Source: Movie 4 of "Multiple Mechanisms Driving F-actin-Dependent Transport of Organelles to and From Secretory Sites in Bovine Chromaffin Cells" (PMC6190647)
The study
The authors film cultured chromaffin cells from bovine adrenal glands by confocal microscopy, stimulate secretion by depolarising them with high-potassium (59 mM KCl) solution, and examine the F-actin cytoskeleton, vesicles and mitochondria.

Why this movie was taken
It belongs to the tests of myosin II; a companion movie shows a cell expressing the wild-type light chain. One living cell is shown in an equatorial plane after an opening text card. Green is EGFP-LifeAct, which labels F-actin. Red is a DsRed-tagged myosin II regulatory light chain carrying T18A and S19A, a form that cannot be phosphorylated, over-expressed in the cell. Yellow is overlap of green and red. The cell is stimulated with KCl during the movie. Recordings in the study generally last 60 s, with stimulation from 10 to 50 s; playback is stated as 5x, apparently accelerated. Other movies mark the stimulus with "S"; whether this one does is unsure. Temperature, frame interval and scale are not stated for this movie.

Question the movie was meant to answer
How do F-actin and the cell outline behave during KCl stimulation in a cell expressing this mutant light chain?

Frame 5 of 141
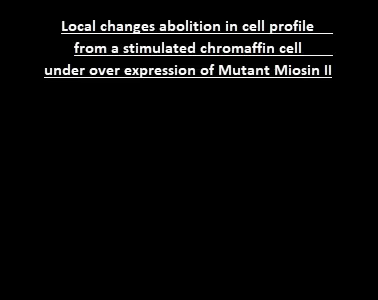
Chromaffin cells of the adrenal medulla store catecholamines in dense-core granules and release them when depolarised. High potassium opens voltage-gated calcium channels, calcium enters, and docked granules fuse with the plasma membrane. Beneath that membrane lies a cortex of F-actin, which holds granules back but also guides them and helps drive fusion. From other work, calcium-calmodulin activates myosin light chain kinase, which phosphorylates the regulatory light chain of myosin II at Thr18 and Ser19; the motor then assembles into filaments and pulls on cortical actin, while calcium also promotes local actin disassembly and regrowth.

This cell over-expresses a light chain with both residues changed to alanine. It should compete with the endogenous chain and leave much of the myosin II unable to be switched on, although some normal motor probably remains. LifeAct reports F-actin and DsRed reports the mutant chain, so the test is whether the cortex and cell outline still deform when calcium rises.

No cell is visible yet, so its resting state cannot be judged. The opening card announces that local changes in cell profile are abolished; that is the authors' conclusion, to be checked against the cell's own behaviour.

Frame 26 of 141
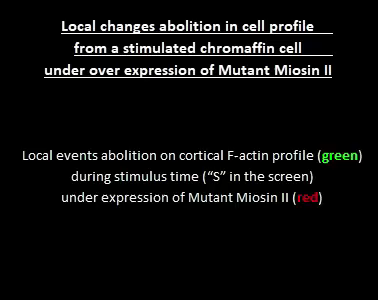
The cell has still not appeared, so nothing can yet be said about its cortex at rest or under depolarisation. The card now says that an "S" will mark the stimulus, which settles that doubt: the cell can serve as its own control, with cortical behaviour before potassium compared with behaviour while calcium channels are held open.

The card also narrows the claim to local events in the cortical F-actin profile. Local matters here, because a short stretch of cortex dipping or bulging would suggest actomyosin pulling, or actin remodelling, at a few sites, whereas a shift of the whole outline could equally come from swelling, drift or a change of focus. If the outline stays still under "S", that would fit a need for light-chain phosphorylation, but one quiet cell could also have responded weakly to potassium, since no calcium or secretion signal is described here.

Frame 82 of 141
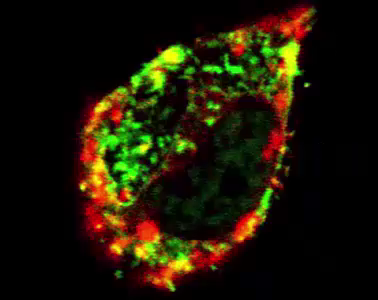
The mutant light chain reaches the cortex, where it would need to be to interfere with contraction. It lines much of the cell edge in thick patches and overlaps F-actin in several of them, as expected if it has joined myosin heavy chains there. Overlap at this resolution does not prove binding, and the round, mutant-rich body beside the nucleus may be an aggregate, since DsRed tends to oligomerise.

F-actin persists despite the mutant, as an uneven cortex and a dense internal meshwork. The meshwork fills the cytoplasm on one side of the large, off-centre nucleus, which holds only faint LifeAct. Its gaps probably house granules and mitochondria, though neither is labelled. The cell tapers to a point at one end, probably an adhesion or short process.

No "S" is showing, so this is probably the unstimulated cell. With no earlier view of it, cortical movement cannot yet be judged.

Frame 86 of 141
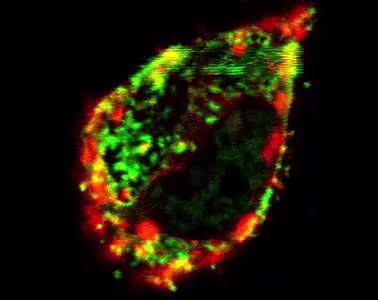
The cell holds its shape, giving a first short baseline: its outline, the cortical patches of F-actin and mutant light chain, and the round mutant-rich body beside the nucleus all stay in place. Inside, the brighter actin clumps, including an L-shaped one near the tapered end, also keep their positions until the latest scan, with only flicker-sized changes in small clusters by the nucleus. A meshwork this steady is probably anchored or entangled, though so few frames cannot show how fast its actin turns over.

The parallel streaks now crossing the actin near the tapered end are not new stress fibres: both cell edges become jagged along the same scan lines while the regions above and below stay in register, so the sample or scanner probably shook. A solution switch could cause such a jolt, but no "S" is visible, and this cannot be counted as a contraction or as a response to potassium.

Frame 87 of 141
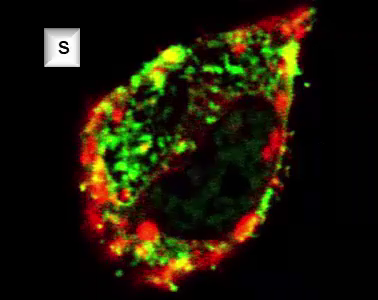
The potassium stimulus is now marked by the "S", so the membrane should be depolarising and calcium entering through voltage-gated channels as the solution reaches the cell, though neither is reported here. The cell has not visibly responded yet: its outline, the cortical patches of F-actin and mutant light chain, and the internal meshwork all hold their baseline positions. This is too early to credit the mutant. In other work calcium enters within milliseconds, but light-chain phosphorylation and actomyosin contraction build up over seconds, so even a cortex with normal myosin II might look still at this point.

The actin near the tapered end is again a set of discrete clumps, the L-shaped one included, in their earlier places. This immediate recovery supports a brief mechanical shake, and its timing just before the "S" makes the solution switch a likely cause. The cortex came through the jolt without lasting deformation, so this scan is a usable reference for the stimulated period.

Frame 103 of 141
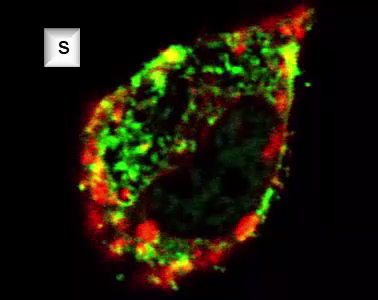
The cell keeps its outline under high potassium, so the cortex shows no local dip or bulge while calcium channels should be open. If the cell footage spans the study's usual 60 s, this covers roughly 16 s of stimulation, and the cortical F-actin edge has typically moved less than 1% of the cell radius. In the companion movie of a cell expressing the wild-type chain, about half of the outline had moved by 3% of the radius or more at the same delay. The stillness is therefore informative, and fits mutant chains keeping cortical myosin II inactive, though a weak calcium response would look the same.

The actin is not static everywhere. A small F-actin patch at the cortex, next to the actin cup around a mutant-positive body, brightens steadily by nearly half while LifeAct in the whole cell falls by about a tenth. Calcium-driven actin assembly could do this without myosin II, but a slight change of focus could bring the patch into view. Most other clumps stay put. The mutant signal fades by about 13% without the edge retracting, so bleaching or slight defocus is likelier than motor leaving the cortex.

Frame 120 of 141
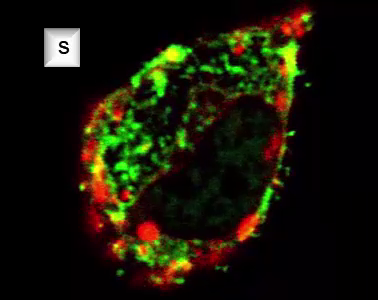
The cell still holds its cortex without a clear local dip or bulge after perhaps half a minute of high potassium, assuming the study's usual 60 s recording. The thick F-actin patches stay in place. Opposite the tapered end, near the round mutant-rich body, the actin edge creeps inward by 2 to 3% of the cell radius and a short actin-rich process shrinks, but the mutant-labelled edge does not follow, so this is not a clean contraction.

F-actin signal does build up at a few sites. The cortical patch beside the actin cup peaks at about twice its resting brightness around frame 112, then starts to fade. From about frame 108 a focus at the very tip of the tapered end brightens, and a short spike beside the nucleus follows. Calcium-dependent actin assembly is possible and need not involve phosphorylated myosin II.

The nucleus gradually loses the notch on its side facing the actin meshwork, and its border becomes nearly straight, while the small actin cluster beside it becomes compact. The nucleus may be slowly rounding or turning. A slight focal drift could explain both this and the new foci, so neither can be attributed to potassium or to the mutant.

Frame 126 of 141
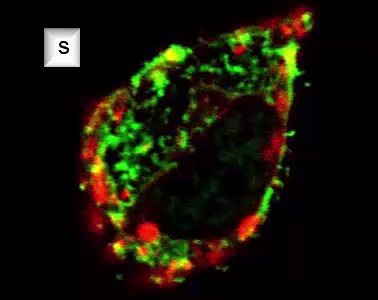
The cell still does not clearly deform its cortex as stimulation continues. The thick F-actin patches, the mutant-rich stretches and the tapered end keep their places. The short actin-rich spikes beside the nucleus, probably microvilli or fine adhesion fibres, neither retract nor extend, although the spike that brightened earlier gains a little more LifeAct signal along its shaft. Activated myosin II would be expected to pull the cortex inward near dense actin, so the quiet patches fit a motor held inactive, with the same reservation about a weak calcium response.

The sites of changing actin are out of step with one another. The patch beside the actin cup goes on fading while the tip focus stays bright, and a new small focus begins to appear on the cortex at the nuclear side. Separate rises and falls suggest local assembly and disassembly, although membrane sites at different heights could also drift through focus at different times.

The mutant signal fades from the remaining nuclear recess, and short actin strands beside it become more distinct. The faint nuclear LifeAct, probably mostly unbound probe, has fallen gradually to roughly 60% of its level before stimulation; bleaching or focus could explain this, so it does not show actin loss.

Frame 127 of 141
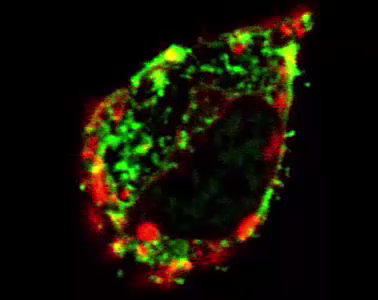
The potassium stimulus has now ended, as the "S" is gone, so the membrane should begin to repolarise and its calcium channels close once the solution is replaced. In chromaffin cells generally, pumps, exchangers and mitochondria then clear calcium over seconds, so light-chain kinase activity would not stop at once.

The cell does not visibly react to the switch: the thick F-actin patches, the mutant-rich cortex and the actin clumps beneath it stay in place, with only flicker-sized differences. No stretch of cortex springs back, as expected if no contraction had built up to be released.

The "S" lasted about 40 frames, matching the study's usual 40 s of stimulation at roughly one frame per second. The outline therefore probably stayed quiet through the whole stimulus, which supports blocked contraction but still leaves a weak calcium response possible. This switch brings no jolt, so the link between the earlier shake and solution exchange is less certain.

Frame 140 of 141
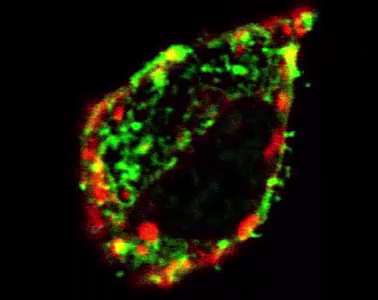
The cell keeps its overall shape through roughly 13 s of recovery, with no clear retraction or rebound, while small sites of F-actin go on changing as they did under potassium. The new focus on the nuclear-side cortex roughly doubles in brightness within about 8 s and then holds steady, and a second one at the base of a spike doubles a few seconds later. The cortical patch beside the actin cup fades back to about its resting level. An actin strand along the nuclear border sharpens into a hook, the cup looks more nearly closed, and late in the interval the L-shaped clump becomes compact.

Calcium is probably falling now, and actin assembly after calcium-driven disassembly could produce such foci without phosphorylated myosin II. Their separate timing favours local events. The last few scans are different: over frames 138 and 139 LifeAct and the mutant chain both brighten by nearly a quarter around the cell edge but hardly at all in the interior. Two probes rising together cannot come from bleaching and point to an abrupt shift of focus, so the late hook, the closing cup and the extra brightening at the tapered tip are weak evidence of biology.

The mutant cell thus shows no clear local cortical contraction during or after the stimulus, as the authors claim. Its small actin structures probably still turn over, so the defect would lie in pulling rather than in all actin dynamics. Without a calcium readout, a weak response remains possible.

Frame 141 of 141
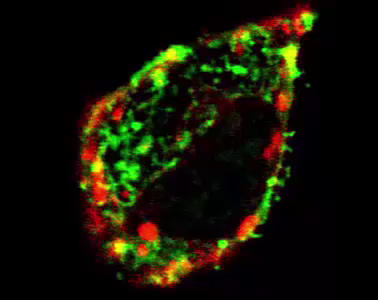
The cell does not visibly change in this last scan: the cortex, the tapered end and the spikes beside the nucleus hold their places, and the differences inside are small. The hooked actin strand at the nuclear border and the nearly closed ring around the mutant-positive body both persist, so they were not single-scan noise, although a lasting shift of focus would preserve them equally well.

The cell ends with nearly the outline it had before potassium: over most of the perimeter the actin edge lies within about 1% of the cell radius of its starting place. The wild-type companion behaves differently under its own stimulus. Its outline begins to deform within about ten scans of the "S", some stretches bulging and others drawing in, and about half of it ends displaced by 3% of the radius or more. That contrast is what would be expected if the unphosphorylatable light chain keeps cortical myosin II from pulling. One cell of each kind cannot establish the cause, and it would still take a calcium signal to show that this cell responded to depolarisation.

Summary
Chromaffin cells release catecholamines when depolarisation opens calcium channels. From other work, calcium also leads to phosphorylation of myosin II (PMC5748413), which then pulls on cortical F-actin. This cell over-expresses a light chain that cannot be phosphorylated, which should leave much of its myosin II unable to contract. The mutant chain lined much of the cortex when the cell was first examined (frame 82), partly overlapping F-actin. The resting cell held its shape, apart from a brief shake at frame 86. High potassium was marked from frame 87 to 126, probably 40 s at about one frame per second. The outline and thick actin patches showed no clear local dip or bulge, and nothing sprang back when stimulation ended (frame 127). Small actin sites did change: a cortical patch beside the actin cup doubled in brightness by about frame 112 and then faded, a focus appeared at the tapered tip from about frame 108, and two more foci appeared on the nuclear-side cortex during recovery. The nuclear notch straightened by about frame 120. An abrupt shift of focus at frames 138 and 139 makes the latest changes hard to interpret. The cell finished with nearly its starting outline (frame 141).

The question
The movie answers partly. How the cell behaved is fairly clear: frames 82 to 86 give the baseline, 87 to 126 the stimulated cell and 127 to 141 recovery. Late in the stimulus the actin edge had typically moved by about 1% of the cell radius, and only about 7% of the outline by 3.5% or more, partly where a short process shrank and the actin edge crept inward opposite the tapered end. In the wild-type companion, a similar late stage showed about 45% of the outline moved by 3% or more, in both directions. Stillness applies to the profile, not to all F-actin. Why the profile stayed still is not settled. Blocked myosin II activation fits the contrast, but this is one cell against one, with no calcium or secretion readout, a baseline of only five scans and some change of focus.

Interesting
A cortical F-actin patch brightened and faded over about 50 scans, beginning near the stimulus, while the tip, spikes and other foci brightened at different times. This could be calcium-linked actin assembly that does not need phosphorylated myosin II. Confidence is low to moderate, because sites at different heights could drift through focus separately. Z-stacks with formin or Arp2/3 inhibitors, alongside unstimulated cells, would test it.

The nucleus lost its notch facing the actin meshwork between frames 103 and 120, and an actin strand followed the straighter border by frame 141. The nucleus may have rounded or turned as the cytoskeleton around it rearranged. Confidence is low because focus may have drifted. Z-stacks with a nuclear-envelope marker, with and without potassium, would test it.

An actin cup surrounded a small mutant-positive body at frame 86 and looked nearly closed by frame 141, while the body itself lost more than half of its signal, much more than the large round body did. It could be an actin coat on an organelle or on aggregated fusion protein. The association is moderately certain; closure is not, because the fading suggests that the plane of view through it changed. Vesicle and lysosome markers, a monomeric tag and z-stacks would distinguish these.

